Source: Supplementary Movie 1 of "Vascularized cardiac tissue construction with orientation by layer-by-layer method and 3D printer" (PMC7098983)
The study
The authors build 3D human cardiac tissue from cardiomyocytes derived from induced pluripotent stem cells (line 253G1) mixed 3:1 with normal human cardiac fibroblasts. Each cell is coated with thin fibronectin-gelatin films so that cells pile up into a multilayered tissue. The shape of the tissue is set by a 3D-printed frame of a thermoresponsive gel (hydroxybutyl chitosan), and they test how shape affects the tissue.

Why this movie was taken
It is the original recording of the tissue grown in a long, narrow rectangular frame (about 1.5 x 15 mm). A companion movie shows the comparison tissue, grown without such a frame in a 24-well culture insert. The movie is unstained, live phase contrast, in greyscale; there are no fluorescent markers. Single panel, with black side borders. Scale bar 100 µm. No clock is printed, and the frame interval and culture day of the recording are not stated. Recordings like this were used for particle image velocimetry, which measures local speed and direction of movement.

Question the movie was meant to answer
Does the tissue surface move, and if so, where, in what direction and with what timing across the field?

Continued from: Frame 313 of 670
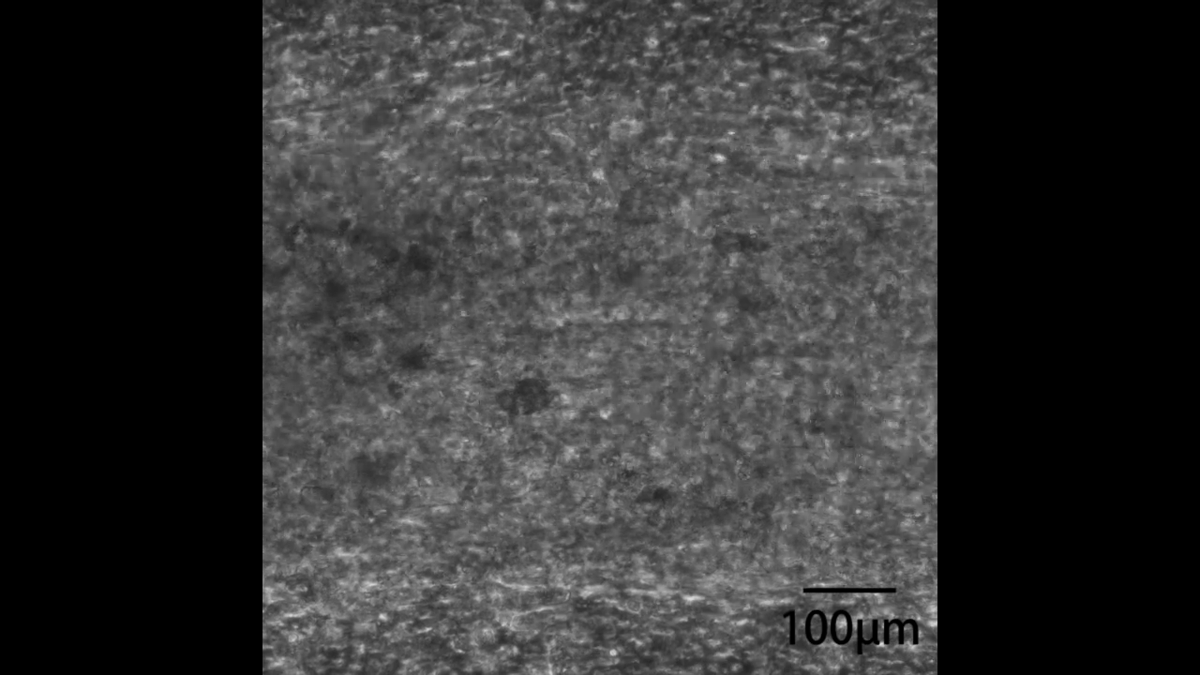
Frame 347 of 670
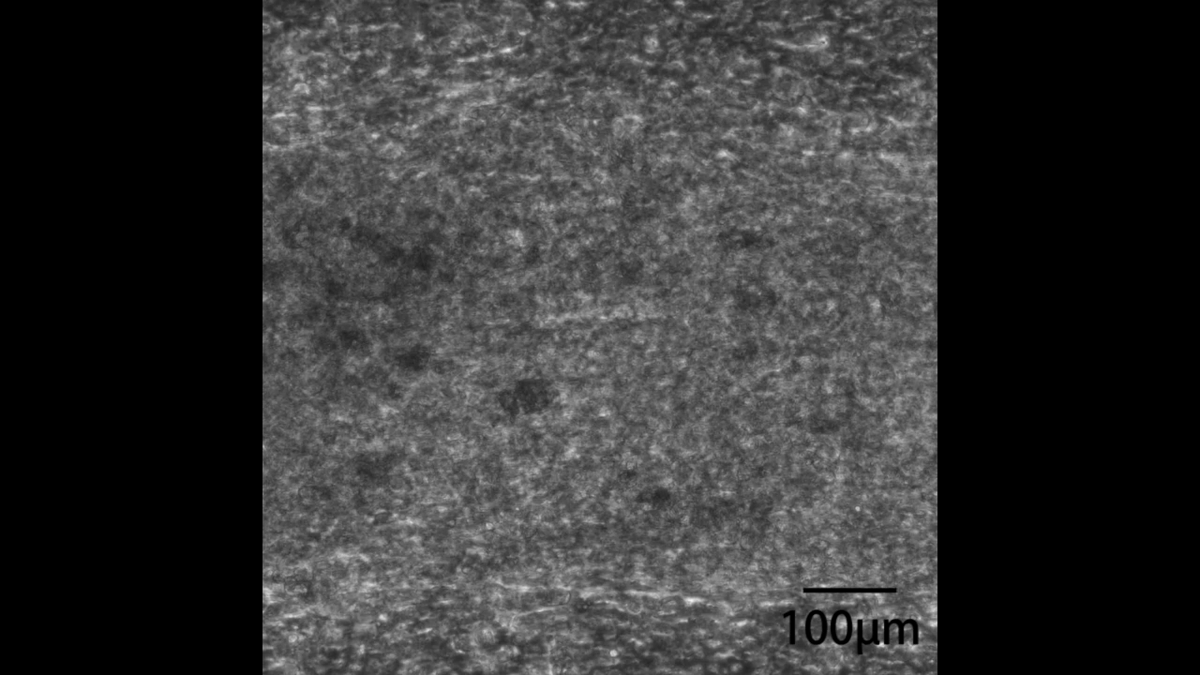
The tissue finishes relaxing from its fifth beat and then stays in diastole, with no extra contraction. At frame 313 the band beside the active flank is still displaced by about 4.4 µm; by frame 319 less than 1 µm remains, the bright spot nearer the middle is sharp, the smaller cluster past the centre is rounder and the thin streak along the presumed long axis is back in its resting place. The last fraction of a micrometre fades slowly, as after the fourth beat, and by frame 347 the cells sit where they rest. The fifth beat therefore lasted about 17 frames, like the others.

The middle and the opposite flank return together with the active band, over smaller distances, so relaxation too is shared by the whole field. Calcium reuptake and crossbridge detachment have probably finished, and a trigger cell is recovering toward threshold unseen. A steady rhythm puts the next onset near frames 366–375.

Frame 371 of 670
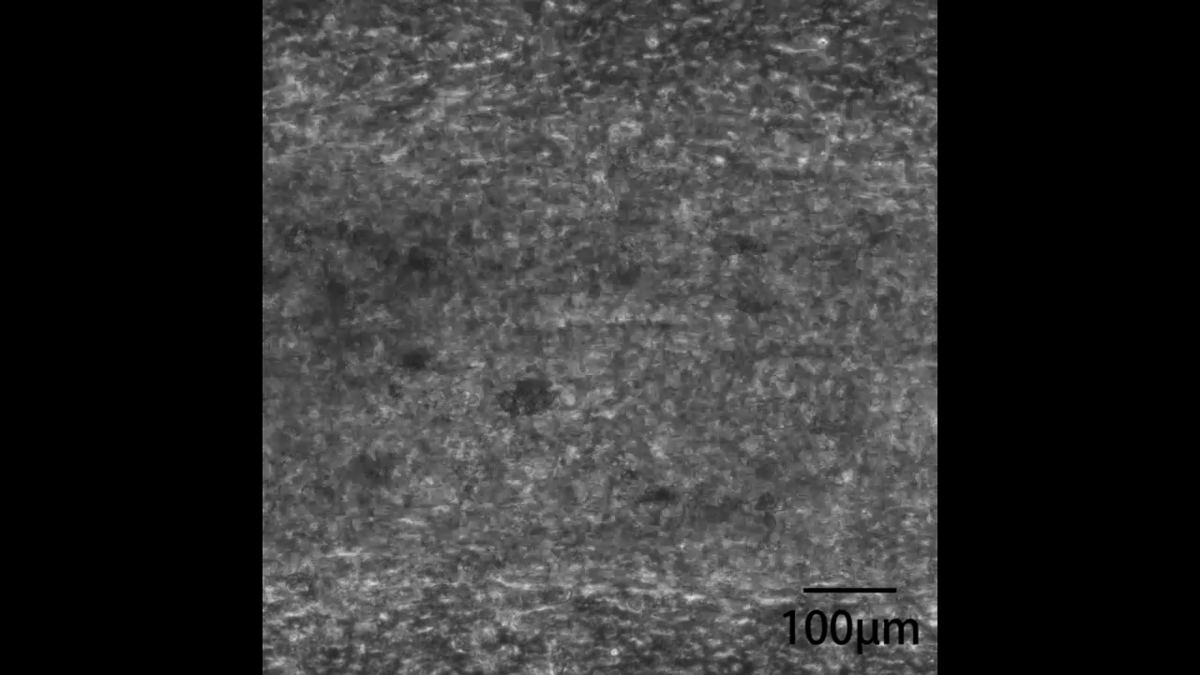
The tissue stays in diastole through frame 367, then fires a sixth beat that has already deformed it by frame 371. Cells hold their positions up to that last step, with no early twitch, and the onset falls within the predicted window. The average over five cycles is about 68 frames, so one dominant pacemaker capturing the coupled cells, or external pacing, still fits best.

Going from no visible movement to 7 µm in four frames suggests that sarcoplasmic reticulum release recruits crossbridges nearly together along the field. The streaks beside the active flank have shifted obliquely inward, the opposite flank's cells have moved about 2 µm toward them, the bright spot nearer the middle has dimmed and shifted, the smaller cluster has flattened and the thin streak has been carried inward. The large central cluster has moved only slightly, but a dark patch between it and the active flank fades, so its surroundings do deform, probably by tilting or changing depth. The rise has not yet levelled off, so this is probably short of the peak.

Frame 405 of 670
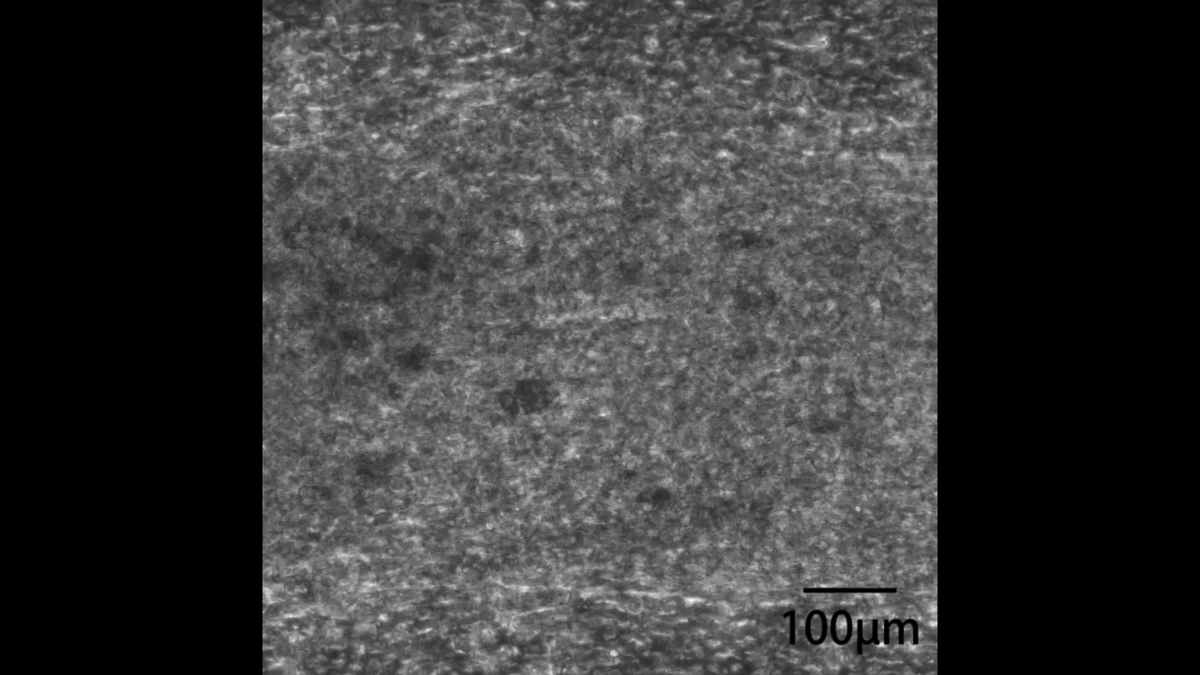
The tissue takes its sixth contraction to a peak, then relaxes and enters diastole. The streaked band beside the active flank moves from about 7 µm at frame 371 to nearly 10 µm at frame 375, is still close to that at frame 379, and has dropped to about 2 µm by frame 383. By frame 388 the streaks, the rounder smaller cluster and the thin streak are all back in place and the bright spot has regained its contrast; they settle through less than 1 µm by frame 405. The beat lasts about 18 frames, within the earlier range.

A rounded peak, within 10% of maximum for about 6 frames, suggests that calcium keeps crossbridges cycling only briefly before reuptake lowers it enough for elastic elements to restore the layers. The dark patch that faded beside the large cluster also returns, supporting reversible tilt or depth change rather than lasting rearrangement. The next onset should fall near frames 435–440.

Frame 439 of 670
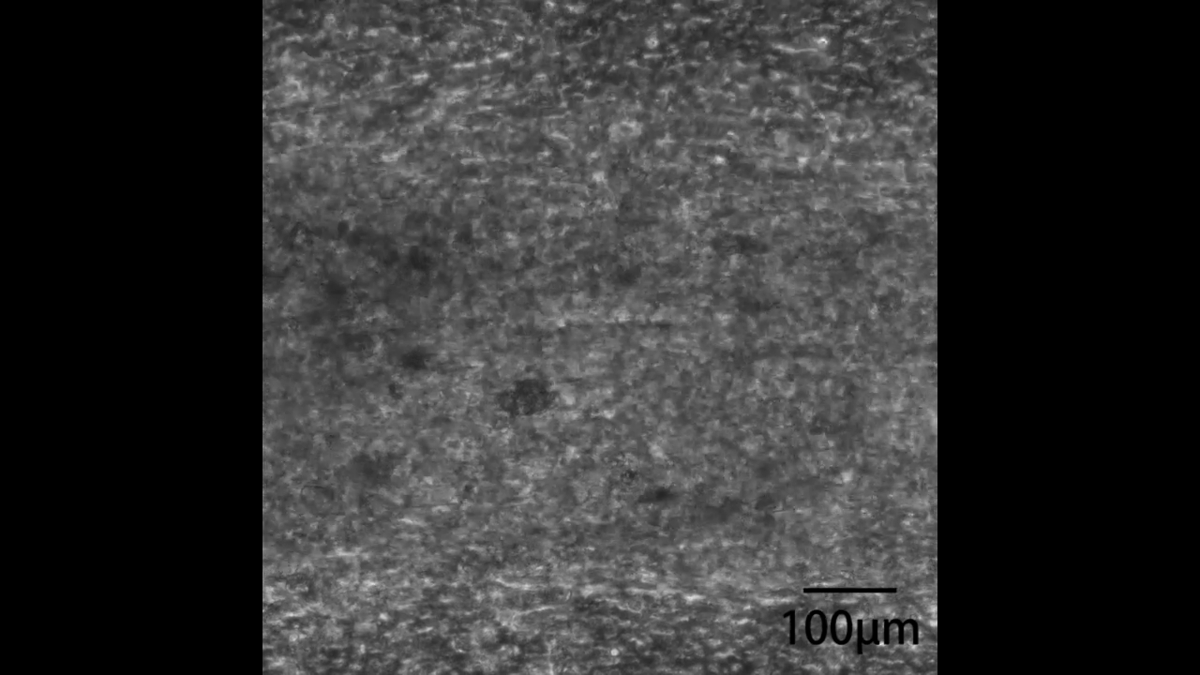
The tissue rests through frame 435, then fires its seventh beat, already clearly deforming it by frame 439 and on schedule. Six cycles now average about 68 frames with no extra or missed beat, so a steady pacemaker capturing the coupled cells, or external pacing, still fits best. Diastole again passes quietly, so any pacemaker depolarization stays mechanically silent until calcium release recruits crossbridges.

Landmarks in the band beside the active flank have moved inward by roughly 6–7 µm and about 3.5 µm along the presumed long axis, while the large central cluster moves little. The bright spot nearer the middle dims, the thin streak is carried inward, and the dark patch between the cluster and the flank fades, the same reversible tilt or depth change as before. Beyond the centre, the smaller cluster flattens and the opposite flank's cells move about 2 µm the other way, both inward and along the axis. Both sides therefore converge across the long axis on a nearly stationary middle while sliding past each other along it.

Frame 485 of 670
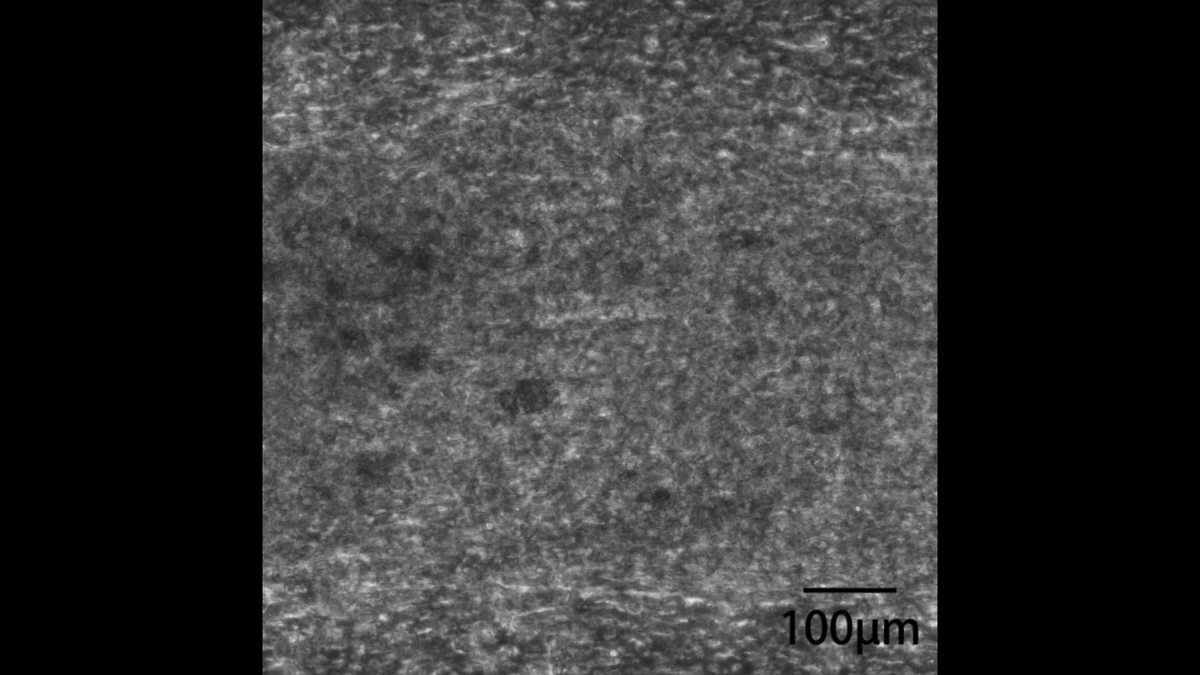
The tissue takes its seventh contraction through its peak, then relaxes and spends the rest of the interval in diastole. The band beside the active flank peaks near 10 µm around frame 443 and is still drawn 9 µm inward at frame 447. By frame 454 its streaks have slid back to within about 1 µm of rest, the bright spot nearer the middle has regained its contrast, and the smaller cluster is rounder. Calcium reuptake has probably let crossbridges detach, so titin and matrix restore the layers within about eight frames.

The remaining micrometre fades slowly, and by frame 485 all these landmarks are at rest, with no aftercontraction or extra beat. Deformation is thus still elastic after seven beats.

The opposite side recoils too: its cells slide back outward by 2–3 µm, and the smaller cluster by about 1.5 µm across and 3 µm along the long axis, while its shape recovers. These movements repeat in every beat so far, so both sides really do converge, unequally, on the middle. If the trigger keeps its rhythm, the next onset should fall near frames 500–508.

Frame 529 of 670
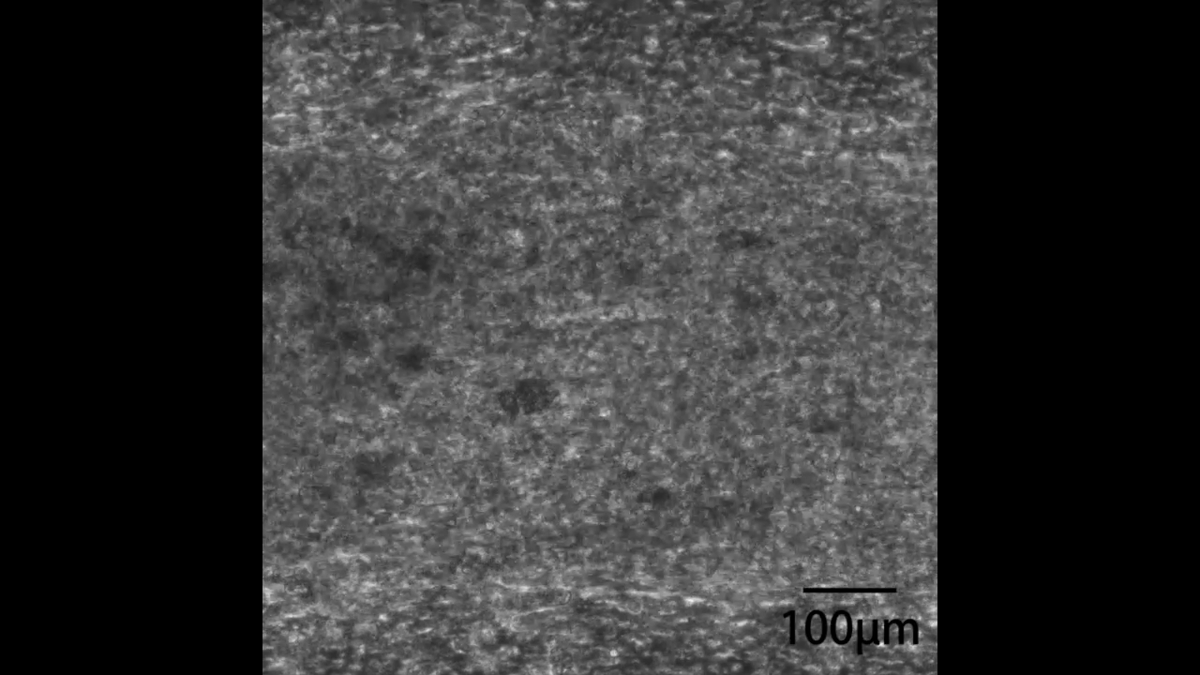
The tissue fires an eighth beat on schedule, then relaxes and rests. Cells stay in diastole through frame 503, are moving at frame 505, peak near 10 µm at frame 511, and have recoiled to within 1 µm by frame 521, settling further by frame 529. Seven cycles now average about 68 frames, so a steady pacemaker or external pacing still fits.

This beat offers a clear view of the contracted state, because fine detail is present at the peak. The streaks beside the active flank lie deepest inward at frame 511 and are already returning at frame 515, so the contraction passes over a rounded top of about 6 frames rather than a long hold. The bright spot nearer the middle is dimmer and shifted, not gone, and the thin streak is displaced but still bright, so part of what changes here is position and part is tilt or depth.

The large central cluster first moves slightly with the active flank, then shifts 2–3 µm the other way along the axis, starting later and ending earlier than either flank. Pulls from both sides probably compete there; an activation delay would not also end the movement early.

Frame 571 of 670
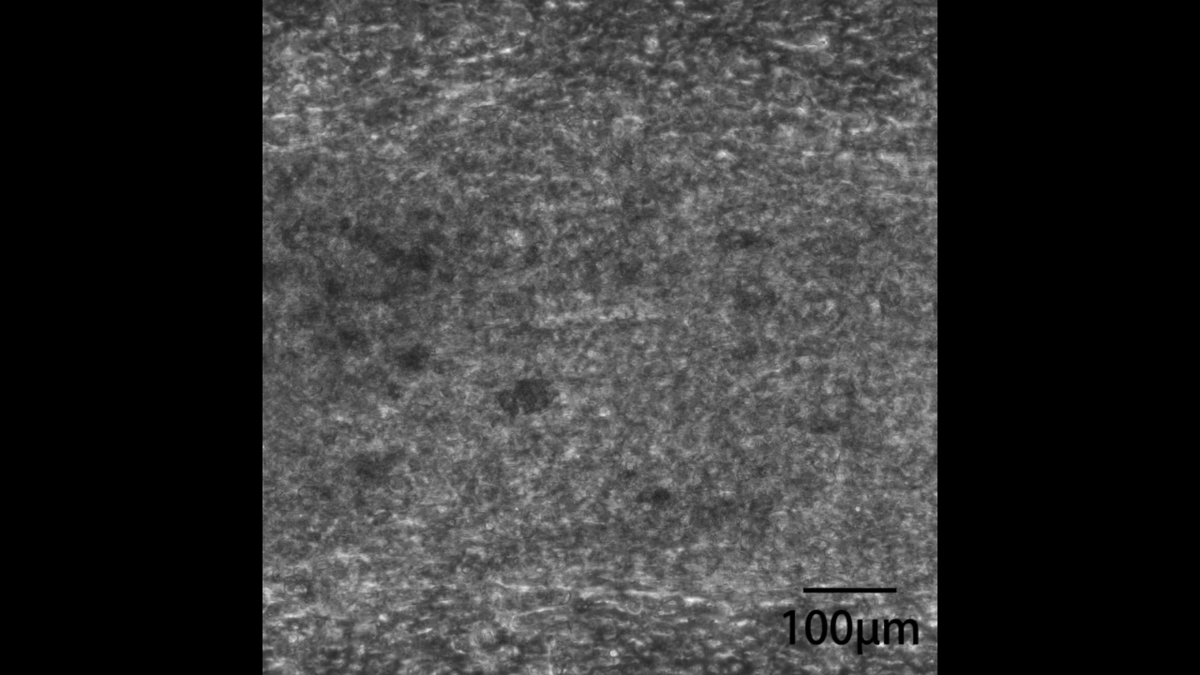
The tissue stays in diastole through frame 569 and is just entering its ninth contraction at frame 571. The large central cluster, the streaks beside the active flank, the bright spot nearer the middle and the thin streak all hold their places until then, with no aftercontraction or extra beat. Long quiet of this kind fits low resting calcium and few attached crossbridges, while a trigger cell probably recovers toward threshold without moving anything.

At frame 571 the whole band beside the active flank has moved about half a micrometre inward, several times more than its scatter at rest, and the opposite flank's cells show a trace of movement the other way. This falls when a 68-frame rhythm would start the next beat, and it has the direction of every earlier contraction, so it is most likely the first shortening as calcium begins to rise and the earliest crossbridges attach. The bright spot and thin streak still look as they do at rest.

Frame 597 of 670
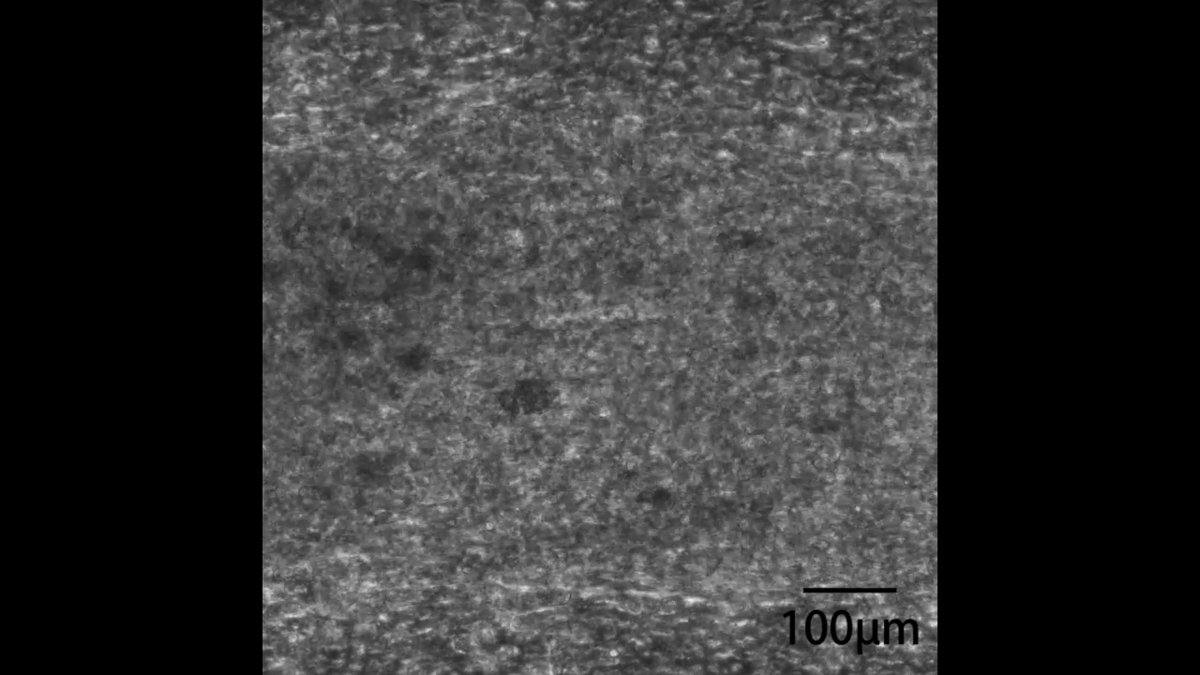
The tissue carries its ninth beat through to completion and then returns to diastole. The half-micrometre shift at frame 571 grows to about 6 µm by frame 573 and 9 µm by frame 575: the streaks beside the active flank have moved inward, the bright spot nearer the middle has dimmed, the thin streak has shifted and the smaller cluster has flattened. Displacement peaks near 9.6 µm at frames 577–579, probably while calcium keeps crossbridges cycling, and starts to fall by frame 581. It is about half gone at frame 584 and nearly all gone by frame 588, when the spot is clear again; what is left fades to under half a micrometre by frame 597. Most recoil thus fits into about seven frames, as expected when calcium reuptake frees crossbridges and elastic elements restore the layers.

Eight cycles now average about 68 frames, and the opposite flank and central cluster repeat their small excursions, so rhythm and mechanical pattern both remain stable. The next onset should fall near frames 639–644.

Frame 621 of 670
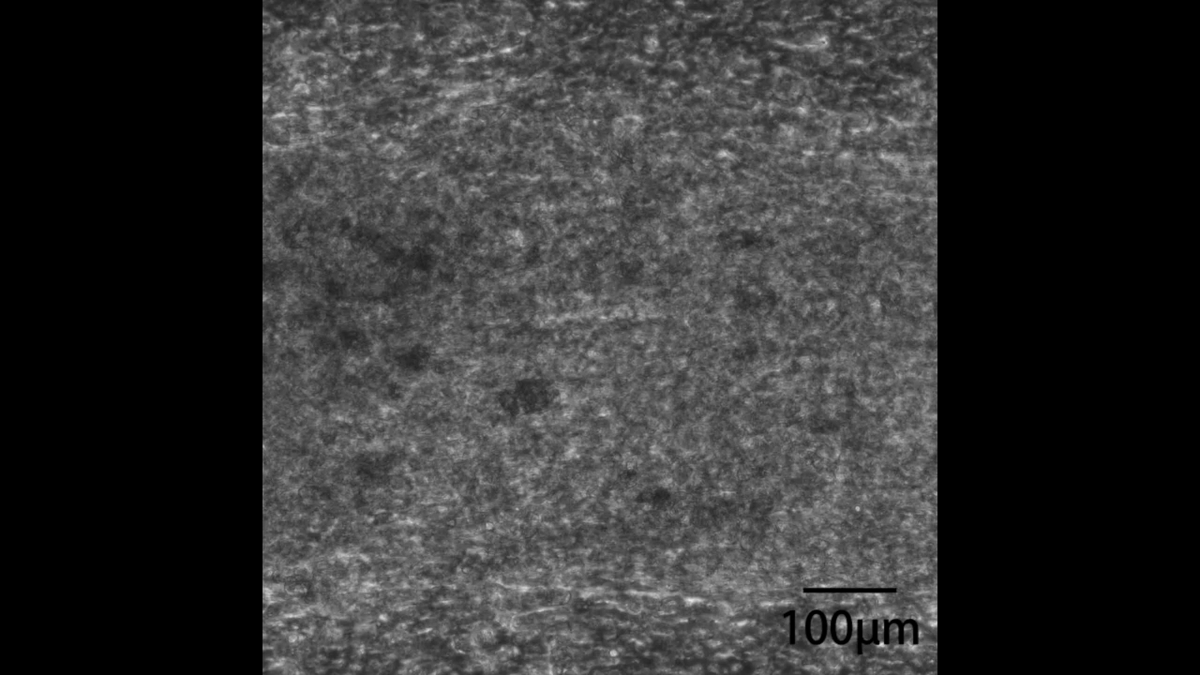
The tissue stays in diastole for the whole interval, with no beat, aftercontraction or visible creep. The streaks beside the active flank, the bright spot nearer the middle, the thin streak along the presumed long axis and both clusters keep their places from frame 597 to 621, and the finer grain from frame 601 is a compression refresh rather than movement. The relaxation after the ninth beat was therefore complete by frame 597.

Stillness on both flanks as well as in the middle means that no region visibly beats out of turn, which fits cells coupled to one trigger, or external pacing. Phase contrast cannot show voltage or calcium, but calcium is probably low enough to leave few crossbridges attached, while sodium channels have had ample time to recover and sarcoplasmic reticulum stores to refill. Nothing here changes the forecast of a tenth onset near frames 639–644.

